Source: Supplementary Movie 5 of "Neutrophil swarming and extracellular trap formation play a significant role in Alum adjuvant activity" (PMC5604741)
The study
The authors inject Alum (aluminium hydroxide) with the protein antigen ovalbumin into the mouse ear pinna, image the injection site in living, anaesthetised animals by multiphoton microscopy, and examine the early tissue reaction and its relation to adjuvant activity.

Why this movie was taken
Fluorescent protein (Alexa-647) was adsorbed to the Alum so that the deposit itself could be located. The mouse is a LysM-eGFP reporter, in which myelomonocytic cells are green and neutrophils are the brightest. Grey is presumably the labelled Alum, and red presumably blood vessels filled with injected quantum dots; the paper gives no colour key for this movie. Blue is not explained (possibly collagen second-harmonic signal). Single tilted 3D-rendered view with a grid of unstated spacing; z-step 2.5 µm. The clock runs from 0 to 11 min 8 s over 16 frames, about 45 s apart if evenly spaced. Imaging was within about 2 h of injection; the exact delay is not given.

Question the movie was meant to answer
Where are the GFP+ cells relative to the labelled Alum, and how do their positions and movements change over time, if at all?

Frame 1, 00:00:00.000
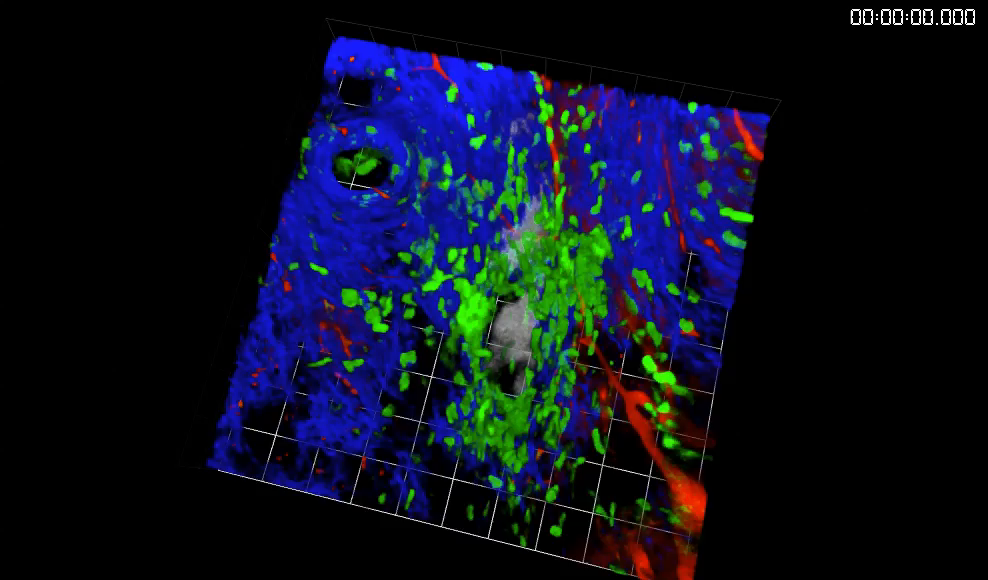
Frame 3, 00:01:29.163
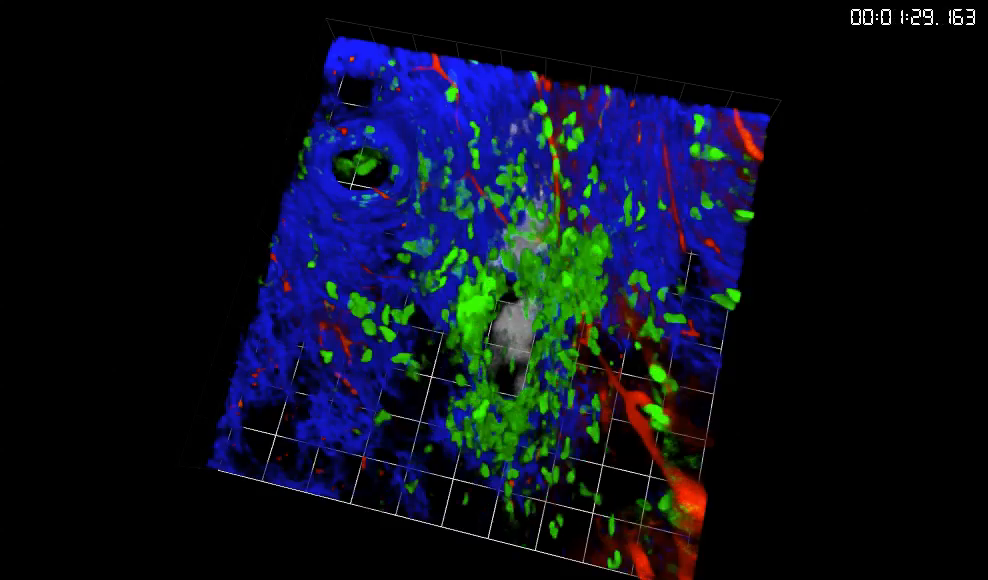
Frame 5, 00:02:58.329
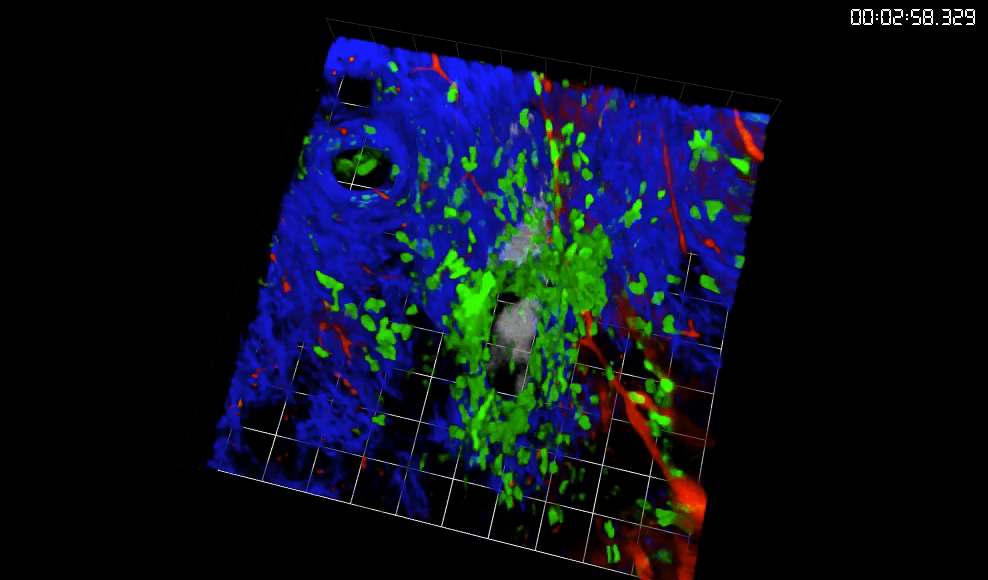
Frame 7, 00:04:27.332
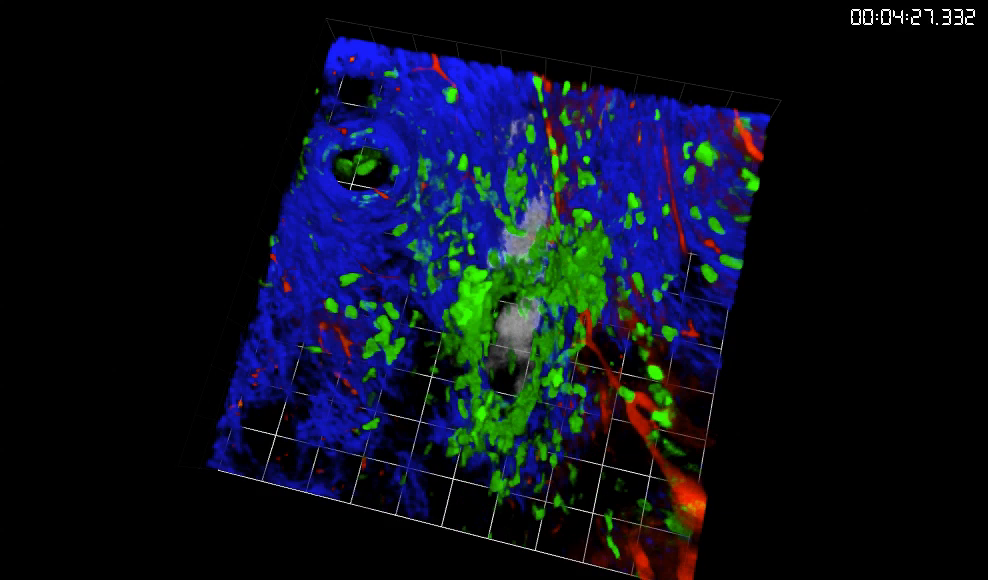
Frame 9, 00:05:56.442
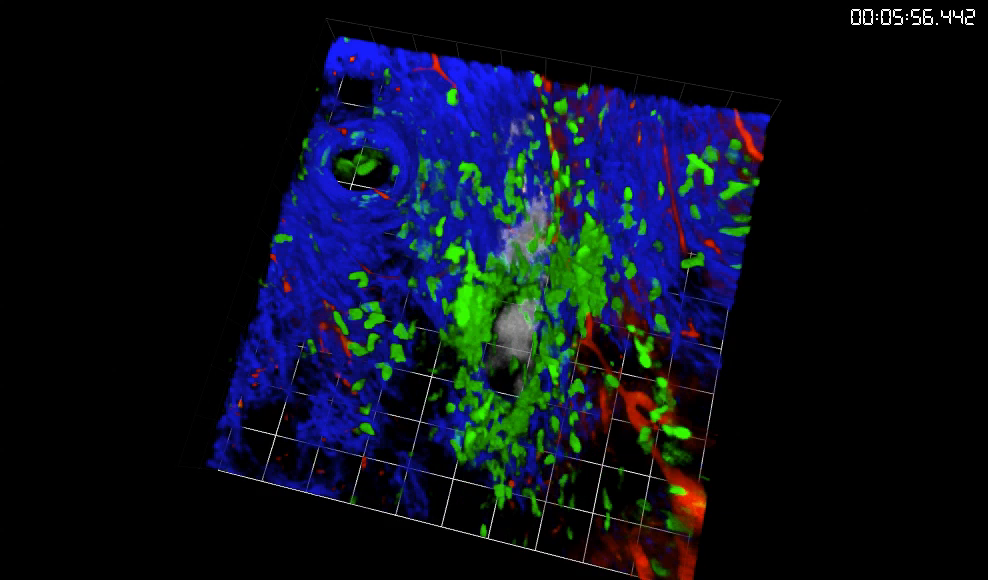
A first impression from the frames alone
The collar follows the rim of a matrix-free pocket more closely than the Alum surface. Seen: the core sits in a gap in the probable collagen signal. Most of the dark pocket below it stays empty of GFP+ cells, although little or no Alum is visible there, and the lower collar lies across the pocket from the core. The upper Alum extension, which overlies matrix, is overlapped by cells. Known: leukocytes in dermis often use collagen as a scaffold. Inference: missing scaffold or a fluid-filled injection cavity, rather than repulsion or density of Alum, may keep cells out. This would change the reading of 'excluded from the deposit'. Unlabelled material, signal loss at depth or projection could imitate an empty pocket.

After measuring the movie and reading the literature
Dark pocket beside vaccine adjuvant, cause untested
In one movie, a small dark gap below an injected lump of vaccine adjuvant is flanked by faint adjuvant signal and has dim immune cells in or behind it, and the cell collar generally follows the visible adjuvant more closely than the visible collagen.

The tests that would decide this question cannot be run: raw optical sections, a fluid dye and a labelled control injection are not available. Everything below concerns one deposit in one opaque, tilted render.

When Alum is injected into mouse ear skin, neutrophils gather around it. The first reader noticed a black pocket below the Alum core, with GFP+ cells on its far side, and suggested that cells line a matrix-free space rather than the Alum.

The pocket and lower arc are visible in 16 of 16 frames, and the arc's edge hardly moves. Two details need correcting. Faint label flanks the pocket on its left and lower right, although its middle is nearly black. Dim green objects lie in or behind it, covering 10-24% of a box there.

The title comparison does not hold generally. Of 24 directions from the core, the collar's inner edge is nearer the faint Alum edge in 19, nearer visible blue in 4, with one tie. The exception is partial: one measurement puts the lower rim nearer matrix (2.2 against 20 pixels), another finds the two similar. Since 59% of nearby collar pixels are also close to matrix, against 68% of the lower rim, a specific association is not shown. Opaque cells hide matrix under about a third of the zone around the core.

Does missing scaffold keep cells out? Green is somewhat less frequent over dark than blue areas in 6 of 7 distance bands, and the darkest quarter has the fewest cells in Movies 1 and 2 but not in Movie 4. That direction favours the first reader. Within 180 pixels the differences are small beside the decline with distance from Alum, and depth fading would produce them too. A review describes neutrophil movement as substrate-independent. A dominant scaffold effect is therefore unlikely, not disproved.

The paper's Fig. 3f, apparently the same site, shows Alum legs beside the pocket, a collagen lip below and cells beyond; the passages read do not comment. The simplest reading, inferred at about even odds, is one injection cleft whose dim or deep portion looks empty. Fluid remains possible, as does signal loss: the OVA-only movie also has a dark, cell-poor patch. Cells overlapping the core and upper Alum show that the collar is not strictly outside the deposit in projection. Grey reports labelled ovalbumin, so unlabelled Alum would be missed.

None of the other four movies repeats the arrangement or provides a proper control. The picture is already in the paper; what remains is a caution about reading single renders as exclusion zones.

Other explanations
(a) Fluid-filled or torn cavity without Alum, cells lining its collagen wall: about 25%. For: blue lip in Fig. 3f and from about frame 6; see-through grid; lower rim close to matrix. Against: label on two sides; cells in or behind the pocket. Microneedle injection into skin gave local swelling and no single large cavity (PMC6137045; excised porcine skin). Needs a fluid dye; not testable here.
(b) Missing collagen scaffold keeps neutrophils out: about 10%. For: GFP occupancy is lower on black than on blue in 6 of 7 distance bands (0.39 v 0.44, 0.40 v 0.46, 0.38 v 0.36, 0.21 v 0.24, 0.13 v 0.16, 0.06 v 0.07, 0.011 v 0.021); the darkest quartile has the fewest GFP pixels in Movies 1 and 2, though not in Movie 4. Against: the within-0-180 px differences are small (at most about 20%) next to the fall with distance (about 0.4 to 0.01); a dark gap left of the collar contains GFP in 16 of 16 frames (5-14% cover; its polygon may touch the collar edge); neutrophil movement is reviewed as substrate-independent (PMC9038224). Projection and depth fading confound all of these counts.
(c) Signal loss, shading or projection, no real pocket: about 15%. For: single view; blue area falls from 103,236 to 93,115 px; blue fades toward the lower part of the volume; dark patch in OVA-only Movie 1. Against: stable outline, bright cells below it.
(d) Exclusion by dense Alum: would bear on the core; cell overlap with core and upper Alum speaks against complete exclusion, but depth is unknown. Not given a separate probability.

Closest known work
NEAREST: PMC5604741 (source, opened in part): Fig. 3f already shows the same Alum, pocket, collagen lip and cells. Left over: only a comment on the pocket and distances from a render, with cause untested.
PMC7589265 (opened, passages): Alum injected into human skin ex vivo, neutrophils in close vicinity to Alum patches at 3 h; no pocket or collagen-edge analysis in the passages read.
PMC9038224 (opened, passages; review): substrate-independent neutrophil migration along paths of least resistance; bears against a scaffold requirement, no test of Alum in those passages.
PMC6137045 (opened, passages): intradermal fluid swells porcine skin locally without one large cavity; no leukocytes.
PMC7372224 (opened, passages): neutrophil clusters and tissue disruption at zebrafish wounds; no Alum.
PMC3879961: tried, not in the open collection; not used as evidence.

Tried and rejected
Could not be run: raw sections, fluid-phase dye, vehicle or inert-particle control, histology, a second labelled-Alum movie. Run: matched-distance GFP occupancy of dark v blue (6 of 7 bands slightly lower in dark; the outermost about half); angular edges (19 Alum, 4 matrix, 1 tie of 24); edge distances with outward-shift controls at 6 threshold settings; rim distances (lower rim nearer matrix). Matrix quartile (dark to bright) v GFP: Movie 4 0.18/0.42/0.32/0.18, Movie 2 0.03/0.09/0.14/0.14, Movie 1 0.018/0.029/0.028/0.023; inconsistent in shape and confounded by depth fading and blue bleed, so no conclusion. No repeated frames (interframe difference 4.1-4.5). Core fading 100 to 91 is too small to create the pocket. Literature searches gave no direct match for the pocket.

